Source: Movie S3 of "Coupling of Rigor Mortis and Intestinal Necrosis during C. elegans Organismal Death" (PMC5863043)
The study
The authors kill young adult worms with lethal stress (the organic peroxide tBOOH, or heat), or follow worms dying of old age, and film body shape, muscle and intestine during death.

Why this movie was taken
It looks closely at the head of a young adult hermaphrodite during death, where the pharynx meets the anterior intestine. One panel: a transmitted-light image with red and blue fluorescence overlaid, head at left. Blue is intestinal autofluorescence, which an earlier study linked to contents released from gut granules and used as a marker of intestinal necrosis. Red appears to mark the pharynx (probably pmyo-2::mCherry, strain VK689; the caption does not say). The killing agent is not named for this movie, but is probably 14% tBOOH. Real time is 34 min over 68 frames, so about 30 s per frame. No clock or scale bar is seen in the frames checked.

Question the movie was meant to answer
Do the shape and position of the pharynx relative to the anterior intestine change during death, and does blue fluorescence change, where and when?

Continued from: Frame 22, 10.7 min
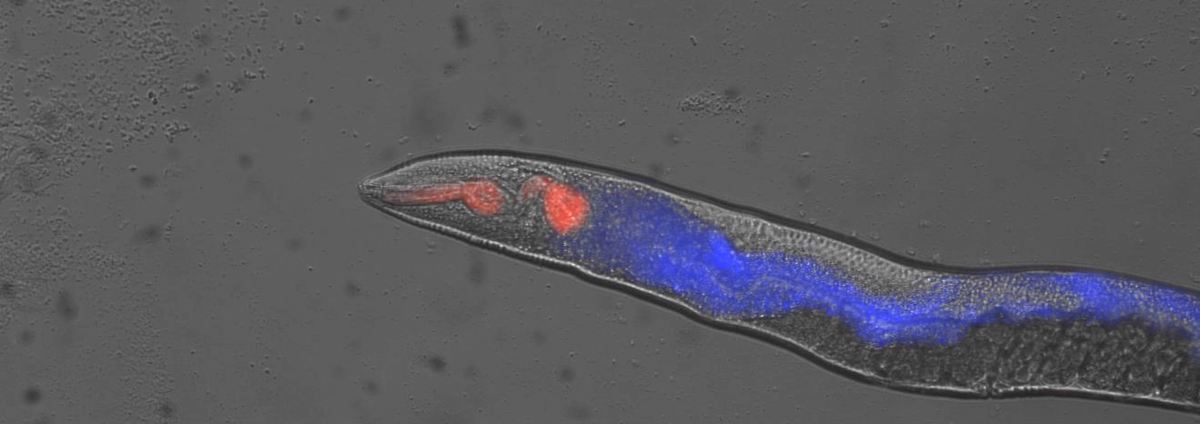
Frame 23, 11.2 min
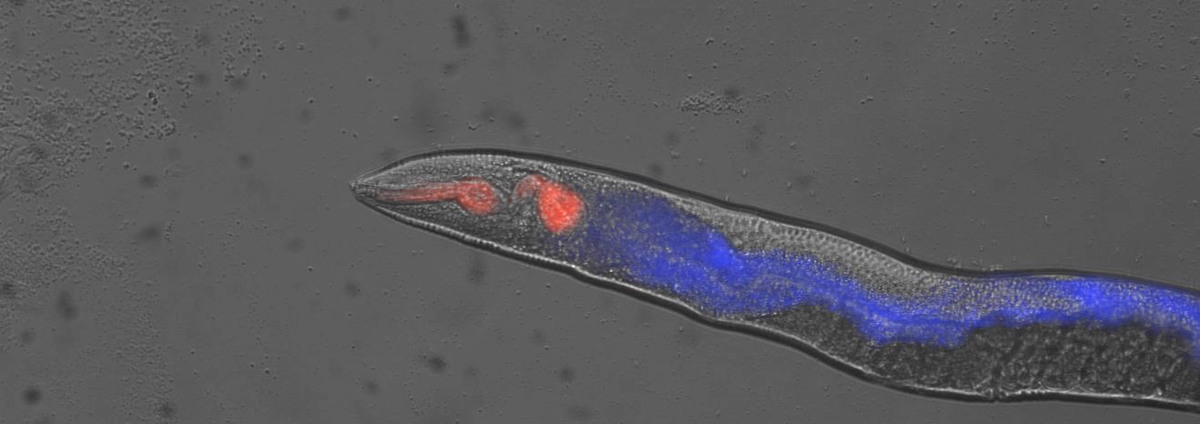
Death in the gut is now mostly a matter of fading in front and filling in behind. The cells by the first embryos, among the brightest half a minute ago, have dimmed, so the loss of signal is following the necrotic wave rearward. The bright flank patch further forward also weakens and shrinks. Leakage through failing membranes or bleaching of freed anthranilates both remain possible. Beside the embryos, autofluorescence becomes more continuous. The coarse-grained stretch ahead gains more diffuse signal but reaches only about a third of its neighbour's level. Light spreading from adjacent gut could do this, as could partial leakage within the stretch, so whether it is gut at all remains open.

The body continues to lengthen by about 2%: the nose moves forward by a little more than in the previous step, and the probable vulva moves tailward by a similar amount. Anterior muscle is therefore probably relaxing too, as pulling from behind would not push the nose forward. The bulbs advance together by about three-quarters as much as the nose, so any straightening of the corpus is slight. Bulb spacing barely changes and the isthmus stays buckled, so strain there has not been released.

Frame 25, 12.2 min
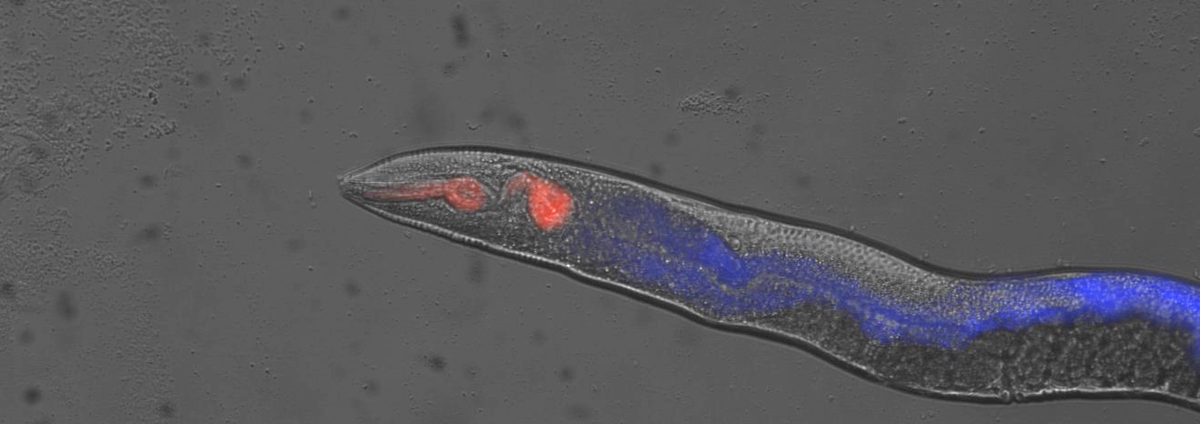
The worm is still lengthening as body-wall muscle probably relaxes. The nose moves forward and the probable vulva tailward in both half-minutes, adding 4–5% between them. The two bulbs now advance almost as far as the nose, with their spacing barely widening and the isthmus still buckled. Instead, the lengthening falls mainly on the gut: the terminal bulb draws away from the nearly stationary flank patch, so the pharyngeal plunger is backing out of tissue it had compressed.

Fading continues through the anterior gut, which is now mottled around a clearer lumen, while the flank patch persists, suggesting one cell holds its anthranilates longer. Beside it a small, round, non-fluorescent body, faintly visible for some minutes, becomes distinct. It is possibly a membrane bleb or fluid-filled vacuole, though focus could sharpen an existing structure.

The gut beside the embryos grows brighter and smoother, as expected from continuing granule rupture, and peaks by the end of this minute. Some of its glow overlaps the coarse-grained stretch, most of which remains dim.

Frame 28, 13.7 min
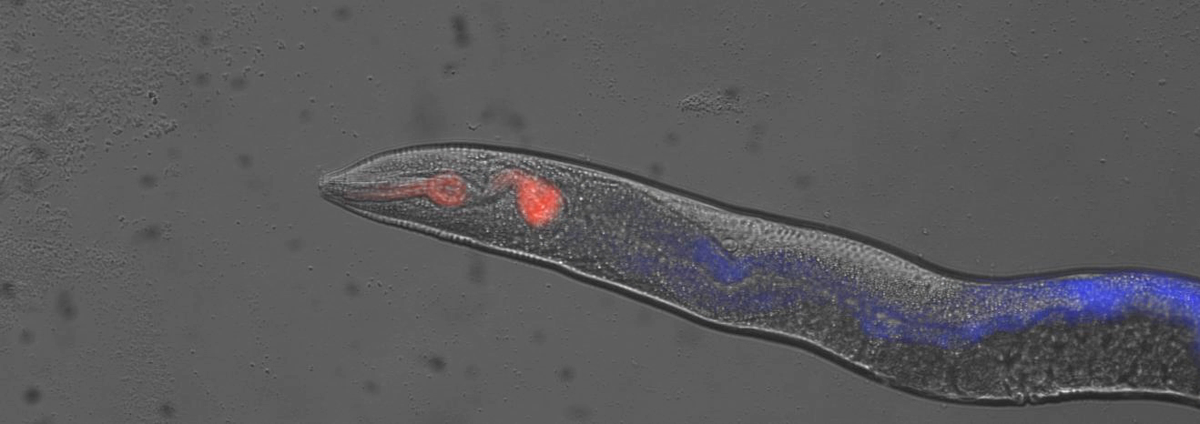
The necrotic anterior gut is steadily losing its fluorescence. Behind the terminal bulb only a faint speckle remains and the lumen borders stand out, while the flank cell still outlasts its neighbours but dims and narrows. Lengthening by about 5% is too slight to dilute the signal this much, so anthranilate leakage or bleaching remains likelier. The gut beside the embryos stays brightest but is already in decline, having lost about a quarter of its signal. The coarse-grained stretch ahead of it dims along with it and has never flared, so it is probably gonad or another structure lying where the gut has been displaced.

The round body beside the flank cell enlarges gradually and holds its place, so a swelling bleb or vacuole now fits better than focus alone.

Body-wall muscle probably continues to relax, the nose advancing evenly as the probable vulva moves tailward. The anterior bulb now outpaces the terminal bulb, widening their spacing by several per cent: compression of the isthmus is visibly easing, though it remains bent.

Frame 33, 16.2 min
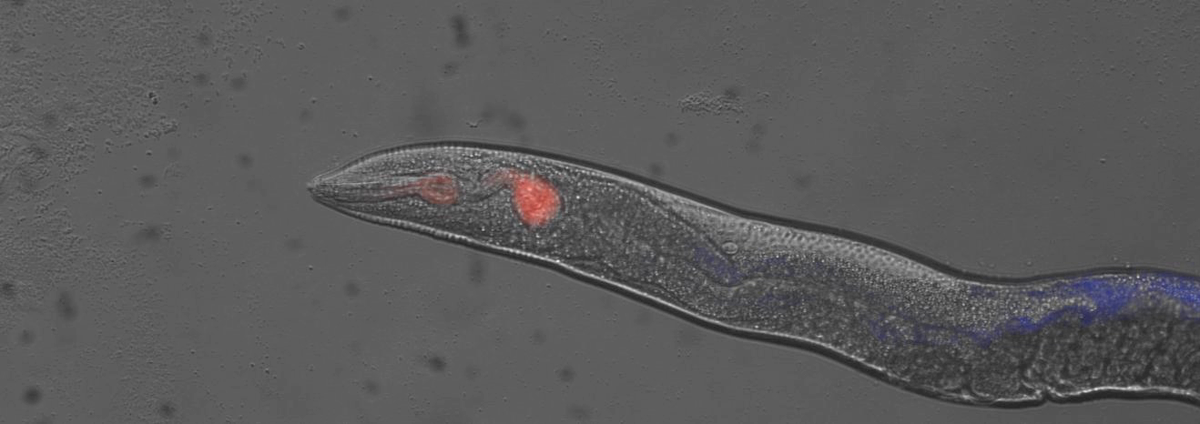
The necrotic wave has given way to general loss of signal, now including the gut beside the embryos. That region fades steadily, losing about two-thirds of its strength in 2.5 minutes, while the anterior gut is almost dark and the flank cell that held out longest keeps only a trace. Since rupture frees anthranilates only once, leakage or bleaching with no fresh release would give this decline; its rate is close to the dimming of intact granules in the first minutes, which favours a large part for bleaching. The pharyngeal marker also weakens, most visibly in the corpus, so bleaching may contribute to both losses; leakage from dying pharyngeal muscle is possible too.

The coarse-grained stretch now shows as a sharply bounded, rounded tongue with residual fluorescence along its margins. Gonad, or another structure displacing gut, fits this better than gut cells that failed late.

Body-wall muscle probably continues to relax, lengthening the nose-to-vulva region by about 4%, though the nose's advance slows. Embryo outlines become clearer as the midbody stretches. The anterior bulb moves forward while the terminal bulb hardly does, widening their spacing by about another 8%. The isthmus is further decompressed but still bent, with the bulbs back to roughly three-quarters of their original spacing.

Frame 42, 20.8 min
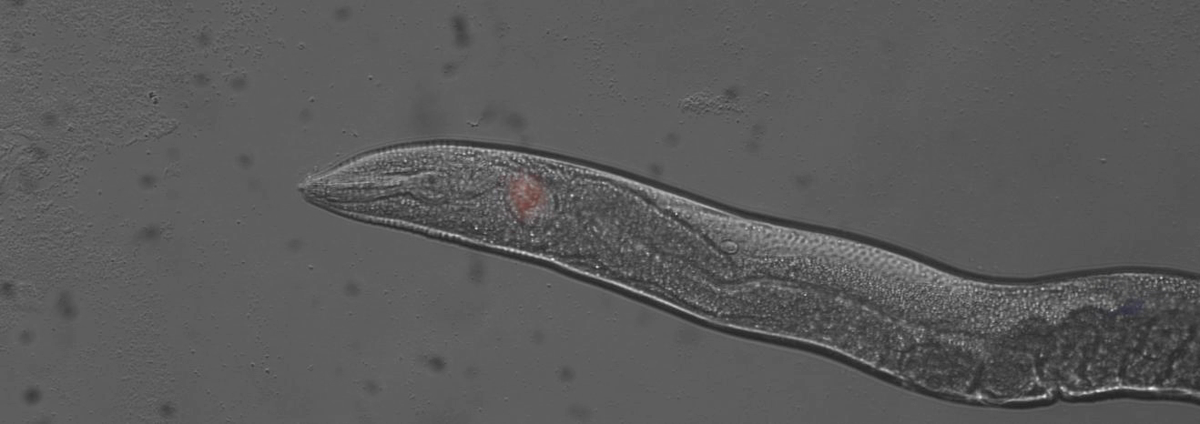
The worm is losing its remaining fluorescent contents, with no sign of a new necrotic wave. Autofluorescence disappears from the anterior gut first and then shrinks beside the embryos to one faint spot, roughly the order in which the cells failed. With no visible fresh release, anthranilate leakage or bleaching would explain this.

The pharyngeal marker fades steadily too. The corpus and isthmus fall below detection while the thicker terminal bulb dims from its edges inward. Its rear outline persists in transmitted light, so the bulb has not disintegrated. If the marker is soluble mCherry, dying muscle cells may be leaking it through failing membranes, but bleaching would also erase the thinner, dimmer parts first.

Body-wall muscle is probably still relaxing, but more slowly: the nose-to-vulva region lengthens only about 3% in 4.6 minutes. Both bulbs drift forward with little change in spacing, so the pharynx does not visibly regain its original length, and the faded isthmus is now hard to trace. The round body beside the gut persists without clear further swelling.

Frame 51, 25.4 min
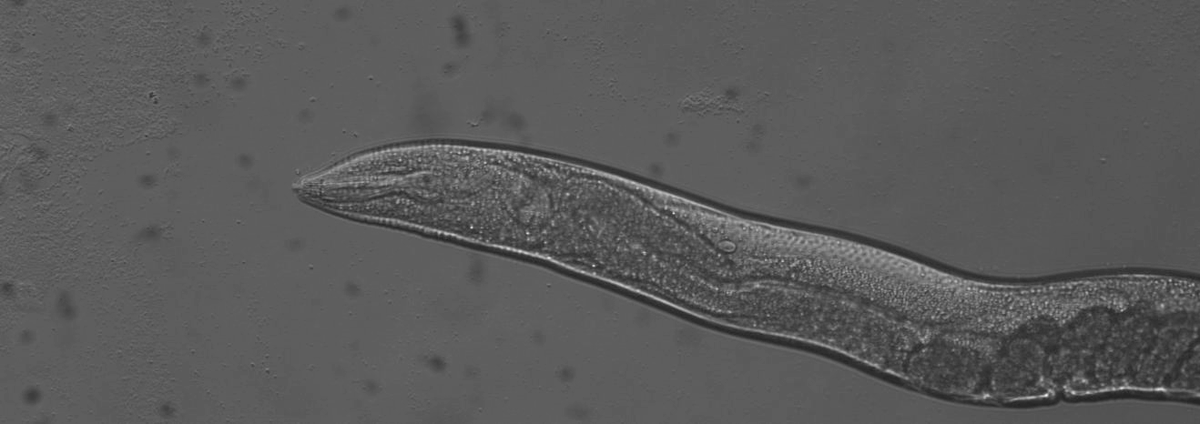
The dying worm has now lost all visible signal from both reporters, while its tissues keep their shape. The last autofluorescent spot beside the embryos is gone within about 1.5 minutes, and no new glow follows, so no further granule rupture is detectable in this part of the gut. The pharyngeal marker outlasts it slightly: the terminal bulb, already faint, dims steadily with each half minute and falls below detection by about 23.3 min. This smooth decline shows no sudden membrane failure; slow leakage and bleaching both still fit. The bulb's rounded rear outline and internal texture remain in transmitted light, so losing the marker does not mean the muscle has broken down.

Mechanically, the worm is almost at rest. The nose creeps forward while the probable vulva stays put, lengthening this region by only about 1%, probably the tail of body-wall relaxation. The terminal bulb and the round body beside the gut hardly move. The embryos look a little rounder and better separated, perhaps because the midbody no longer squeezes them.

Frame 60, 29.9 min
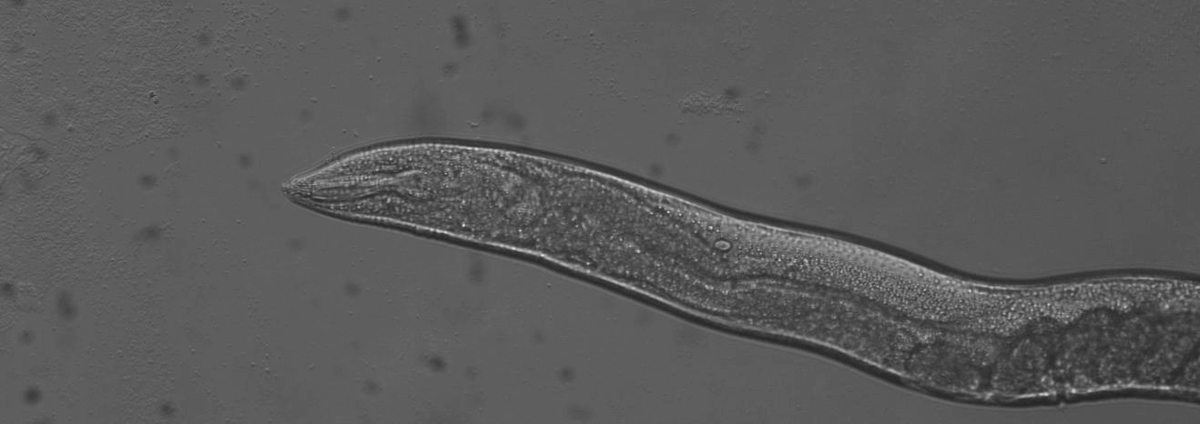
The dead or dying worm is now close to mechanical rest, with only a slow lengthening left in its front half. The nose moves forward, mostly in the first two minutes, while the probable vulva stays put, so this region lengthens by only another 1–2%. Part of that early step coincides with a shift of focus, so the true creep may be slower and steadier. It fits the end of body-wall relaxation, or a passive elastic recoil of cuticle and tissue once the muscle no longer holds tension.

The terminal bulb drifts forward about as far as the nose, while the round body beside the gut moves only about half as much. The pharynx is therefore carried along without visibly lengthening, and the small stretch falls mainly on the gut behind it.

Neither reporter returns, so no late granule rupture is detectable here. The bulb and gut keep their granular texture, and the cuticle remains smooth and intact. The softer embryo outlines are probably a focus change rather than embryo breakdown.

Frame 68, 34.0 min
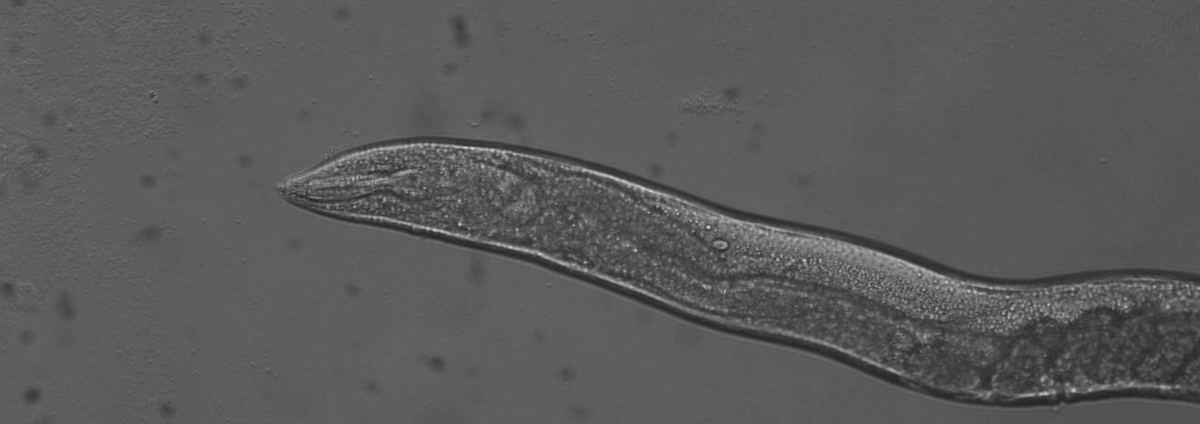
The dead or dying worm is almost at mechanical rest. The nose creeps forward by less than 1% of the nose-to-vulva length, the terminal bulb moves about as far, the round body beside the gut less, and the probable vulva not at all. This small graded stretch fits passive recoil or the last decay of muscle tension. Neither reporter returns, and the bulb, gut and cuticle keep their form, so the tissues have lost function without disintegrating here.

Across the movie, head contraction came first, buckling the isthmus and driving the terminal bulb into the anterior gut. Necrosis followed there within one to two minutes, and contraction and then necrosis travelled rearward. The contraction was probably a rigor-like state: in muscle generally, excess calcium drives contraction and ATP loss locks myosin to actin, though neither was imaged in this worm. The front half later regained much of its length, so the shortening was transient. The sequence cannot show whether muscle failure triggered gut failure or both share a cause. Leakage versus bleaching is not fully resolved, but intact gut lost over three-quarters of its signal before necrosis began, so bleaching probably took a large share.

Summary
The worm's pharynx pumps food into a tube of gap-junction-coupled intestinal cells, within a cuticle shortened by body-wall muscle. At first it moved and its pharynx was straight. From about 2.5–3 min the head contracted, which buckled the isthmus and drove the terminal bulb into the gut. Anterior gut autofluorescence, initially grainy and dimming by over three-quarters in 3.6 min, rose beside the bulb by 4.6 min and flared at 5.1 min, as expected from mass granule rupture during necrosis. This spread rearward, largely cell by cell, reaching gut above the first embryos by 9.6 min and peaking alongside more of them at about 12.2 min. Contraction entered the midbody at 5–6 min, ahead of the glow, and was greatest at about 9 min, when the nose-to-vulva distance had fallen by nearly 40%. The front half then lengthened again, probably as muscle relaxed, to about 83% of its starting length. Autofluorescence faded from front to back. Both reporters were undetectable by about 23 min, yet the tissues kept their form to 34 min.

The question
Yes to both parts. The pharynx was shortened and displaced against the anterior intestine: between 0.0 and 5.1 min the bulbs came about 40% closer, the isthmus buckled and gut cells cupped the terminal bulb. By 16.2 min spacing had recovered to only about three-quarters of its original value. Blue fluorescence rose first beside the terminal bulb (4.6–5.1 min), spread rearward (6.1–12.2 min), then vanished. The movie answers clearly for shape, position, place and timing in this worm. It answers only partly for mechanism: contraction preceded visible necrosis by one to two minutes, but neither calcium nor ATP was imaged here and causation is untested. The final fading probably owes much to bleaching, since intact granules dimmed at a similar rate, but leakage is not excluded. One worm without an unstressed control cannot show generality, although companion movies of the study also show fluorescence spreading from the head and then fading.

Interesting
1. Contraction reached the midbody before the glow, then eased within minutes. Muscle may fail in its own wave, with later loss of tension or passive recoil. The order is fairly certain, the cause is not. Companion movies agree on order: a muscle calcium signal rises in the head before gut fluorescence, and an ATP-sensor change runs from the head as the body shortens. Test: image muscle and gut calcium plus an ATP sensor in the same worm, and repeat in worms with defective muscle contraction.

2. Neighbouring gut cells failed out of step (6.6 and 8.1 min), often glowing faintly before flaring, with abrupt steps between the two levels. Each cell may need to cross a threshold before its granules rupture en masse. I am moderately confident; further back, gonad or other tissue displacing the gut can mimic cell borders. Test: mark gut membranes and granules, image calcium, and compare *inx-16* gap-junction mutants, in which the wave failed to spread in earlier work (PMC3720247).

3. The pharyngeal marker in the terminal bulb outlasted the adjacent gut flare by about 18 min. Pharyngeal muscle membranes may fail much later than gut cells. Confidence is low: the bulb's signal was clipped until about 16 min and then fell smoothly, so bleaching and marker abundance could explain it. Test: use sparse illumination, a membrane-impermeant dye and a membrane-anchored marker.

